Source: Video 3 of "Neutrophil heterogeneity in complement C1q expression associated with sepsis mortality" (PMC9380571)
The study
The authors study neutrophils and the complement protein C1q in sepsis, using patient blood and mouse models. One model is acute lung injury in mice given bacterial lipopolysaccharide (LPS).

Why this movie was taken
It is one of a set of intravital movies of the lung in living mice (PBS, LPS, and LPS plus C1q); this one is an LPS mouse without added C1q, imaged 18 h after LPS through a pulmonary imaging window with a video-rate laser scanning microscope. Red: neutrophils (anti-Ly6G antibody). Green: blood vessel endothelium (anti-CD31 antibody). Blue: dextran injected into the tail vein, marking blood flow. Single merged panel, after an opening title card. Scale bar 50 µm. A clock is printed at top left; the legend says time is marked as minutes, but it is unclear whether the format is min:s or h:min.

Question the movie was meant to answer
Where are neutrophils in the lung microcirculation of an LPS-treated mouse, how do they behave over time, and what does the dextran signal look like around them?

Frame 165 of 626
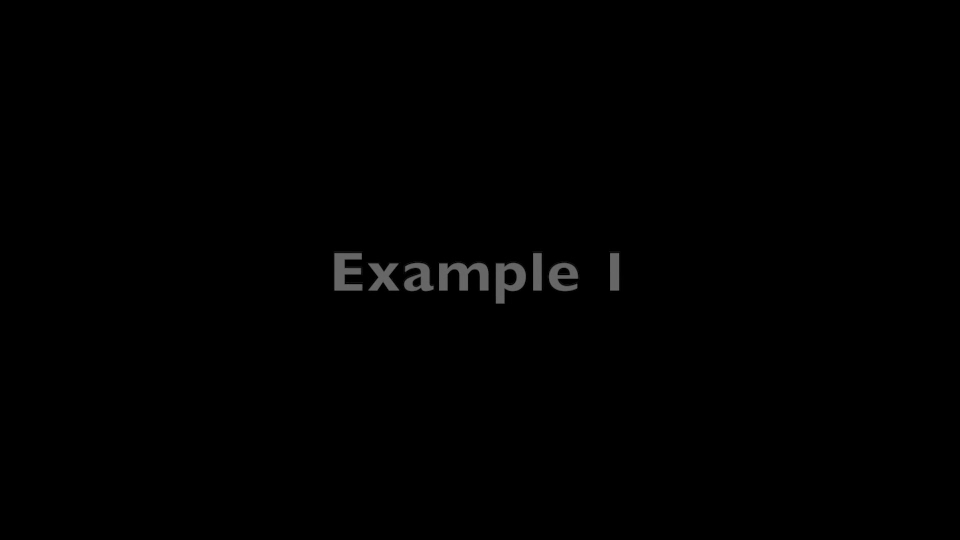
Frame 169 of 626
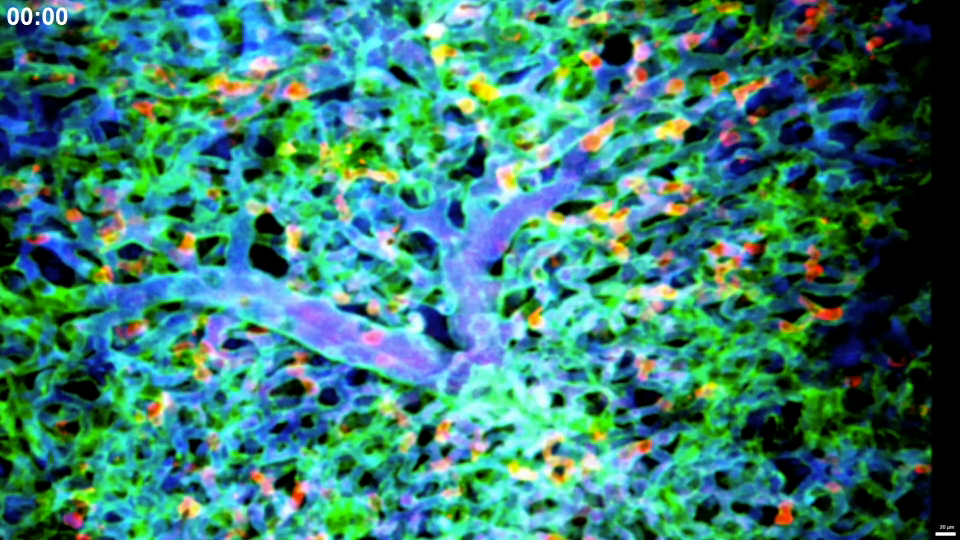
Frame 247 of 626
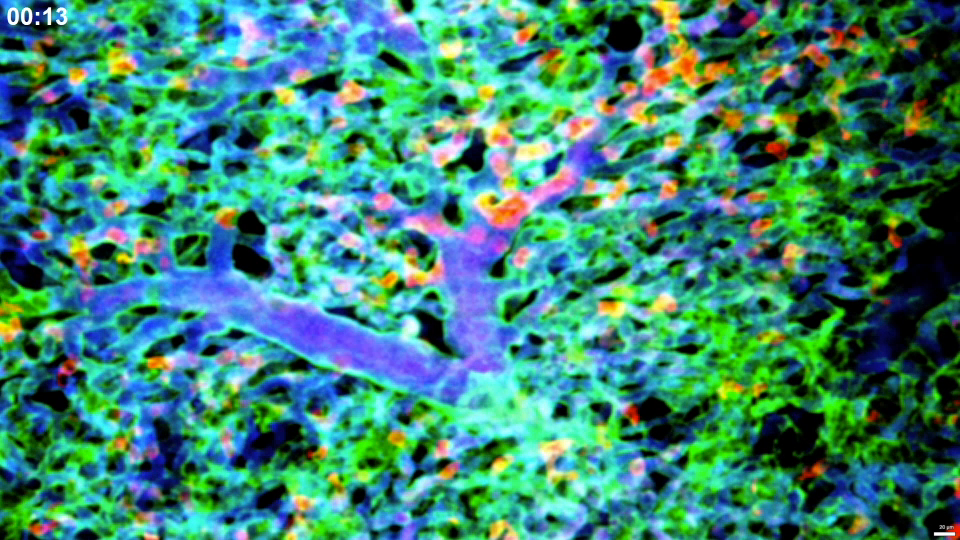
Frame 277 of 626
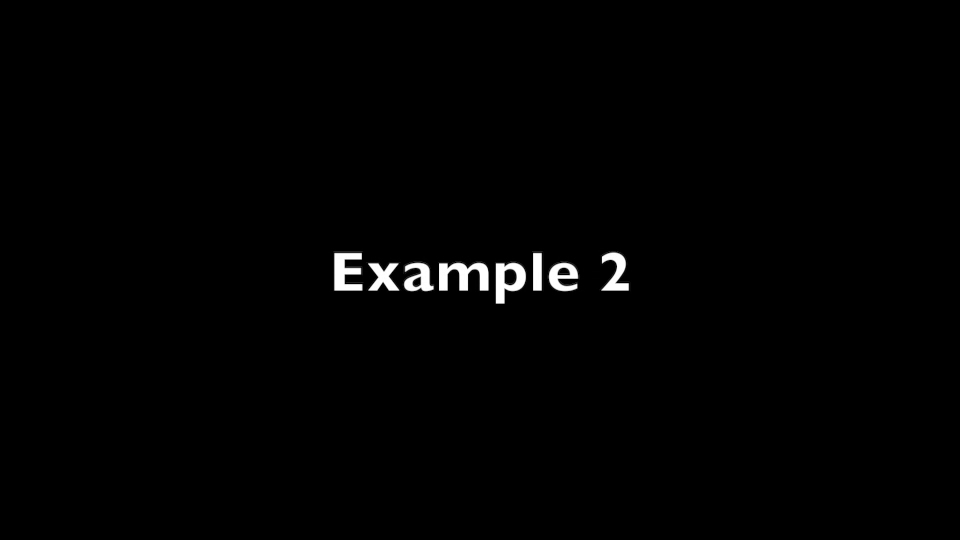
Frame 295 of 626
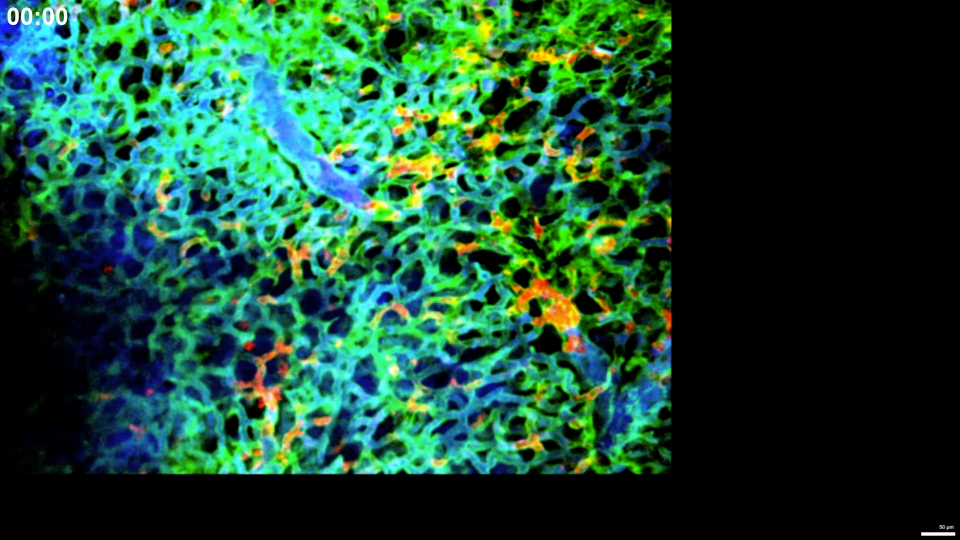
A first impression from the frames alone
A neutrophil mass glides along an open vessel about as slowly as a single wall-associated cell, then breaks at the fork. Seen: a Ly6G mass absent at 00:04 lies along one wall of the curved branch at 00:08, with dextran beside it. It has slid outward by 00:11 and is split over the fork by 00:13 to 00:14. Earlier notes put it at about 85 µm in five clock units, and the single rounded body in the straight branch at about 13 µm per unit, so the two speeds are similar. Inference: similar speeds suggest the mass is held back by wall contacts (collective rolling, sliding or crawling) rather than carried freely as an embolus. A group that moves along the wall as a unit yet divides at a fork is neither a fixed plug nor a free clump. The mechanism depends on the clock: in minutes the speed fits crawling or slow creep, in seconds it fits rolling or slow transport by flow.

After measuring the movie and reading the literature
One neutrophil clump creeps, then breaks up
In one lung vessel of an LPS-treated mouse, one clump of roughly a dozen white blood cells appears within one time step, creeps unevenly along a vessel that still contains dextran tracer, and comes apart around the fork, though whether the cells crawl or are pushed by blood was not tested.

In one field of an LPS mouse, one large group of neutrophils enters a wide, dextran-filled lung vessel and does something 'obstruction' does not describe. How it is held back was not tested: the movie has no flow measurement, no platelet or fibrin label, and no trackable cells inside the mass.

Seen: the curved branch is empty for eight clock units. Within one unit a C-shaped mass of about 1960 µm², about thirteen single-cell areas, lies against the inner wall of the curve. Dextran stays bright beside it; the mass covers 25-54% of the lumen width, later up to 66%. It moves outward and is in pieces around the fork by unit 13. Neutrophils already sat at the island and in the left branch, so not every piece need come from it.

One object? Tissue is stable to 0.3 px, area stays similar and shape overlap is 0.66-0.73 until the break. Replacement by different cells is unlikely but not excluded, since there is one saturated image per unit and 00:09 is blank.

The first reader's 85 µm in five units is right. 'Glides' is too smooth: steps are 10, 16, 6, 42 and 7 µm per unit. The one single cell followed averages 9.3 µm per unit, or about 11 if an uncertain first step is counted; a second cell left within one unit. One mass against one cell, the speeds agree within about twofold, which does not show a shared mechanism.

Minutes is the better clock: legend, Methods at one frame per minute, and Figure 4F's 0:00 to 9:00 labels, though those do not map linearly on the movie. About 10 µm/min is crawling or slow creep, not rolling. Sudden entry, the 42 µm step and a doubling of red area in the distal bed at the same unit also fit a soft embolus that lodges, slips and fragments. Dimming beyond the mass at unit 11 hints at brief partial obstruction.

In-lumen masses occur in 3 of 3 LPS fields and 0 of 2 PBS or C1q movies; glide and break in 1 of 3.

Figure 4F already prints arrival and displacement of this mass, as an obstructing aggregate; in the passages read, speed, fork break-up and clearing are not reported. The nearest paper opened, PMC8089477, has growing neutrophil clusters in lung microvessels. What remains is a modest single case: a mobile, breakable aggregate. Reference 28, unopened, is the main gap.

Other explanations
1. Passive soft embolus (perhaps with platelets, fibrin or NETs) that lodges, slips and fragments under flow: about 28%. For: sudden arrival, uneven steps, break-up at a bifurcation, and a rise of red area in the distal right bed from 9.6 to 18.9% at the same unit 8 while control regions stayed flat, which suggests a shower. Against: several units within tens of µm need strong braking. Not separable here from the leading account.
2. Standing accumulation zone with different cells each time: about 10%. For: one image per unit, saturated red, no cell tracking, neutrophils already at the island and in the left branch. Against: empty for eight units, similar area, overlap 0.66-0.73 while the tail moves from 34 to 72 µm.
3. Lasting fixed plug (the paper's wording): under 5%. It moves and the lumen stays filled with dextran; brief partial obstruction at unit 11 remains possible.
4. Drift, focus or splicing artefact: under 2%. Registration within 0.3 px; the blank at 00:09 is a missing image.

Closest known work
Nearest opened: PMC8089477, lung intravital microscopy after heat-killed E. coli; neutrophils slow and aggregate into growing clusters in microvessels, some cells static and some motile. Same: intravascular clusters and crawling. Left as new: a cluster moving as a unit along a wide vessel and coming apart at a fork, not found in the passages read.
PMC10906226 (opened): neutrophil-platelet aggregates form in situ over about 10 min by crawling neutrophils and occlude lung microvessels in smoke plus flu mice. Same: aggregates, minute-scale crawling. Differs: growth and occlusion, not movement and break-up. It cites Bennewitz 2017 on arteriolar neutrophil-platelet microemboli, which my searches did not return (title only).
PMC11985419 (searched inside): no match on cluster, aggregate or arteriole.
Reference 28 of the paper, on neutrophil sequestration and capillary obstruction in septic lung injury, could not be found or opened. It may show mobile clusters and is the main gap.

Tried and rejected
Drift as the cause (within 0.3 px). Steady gliding (steps 6 to 42 µm/unit). Reading the clock as seconds (disfavoured). Following neighbours inside the mass (red saturated near 245-250). Area as proof of conserved cell number at the fork (neutrophils already there). Distal dimming at unit 11 as proof of obstruction (low values also at units 0 and 2). PMC6437602, guessed as reference 28, is not in the open collection.

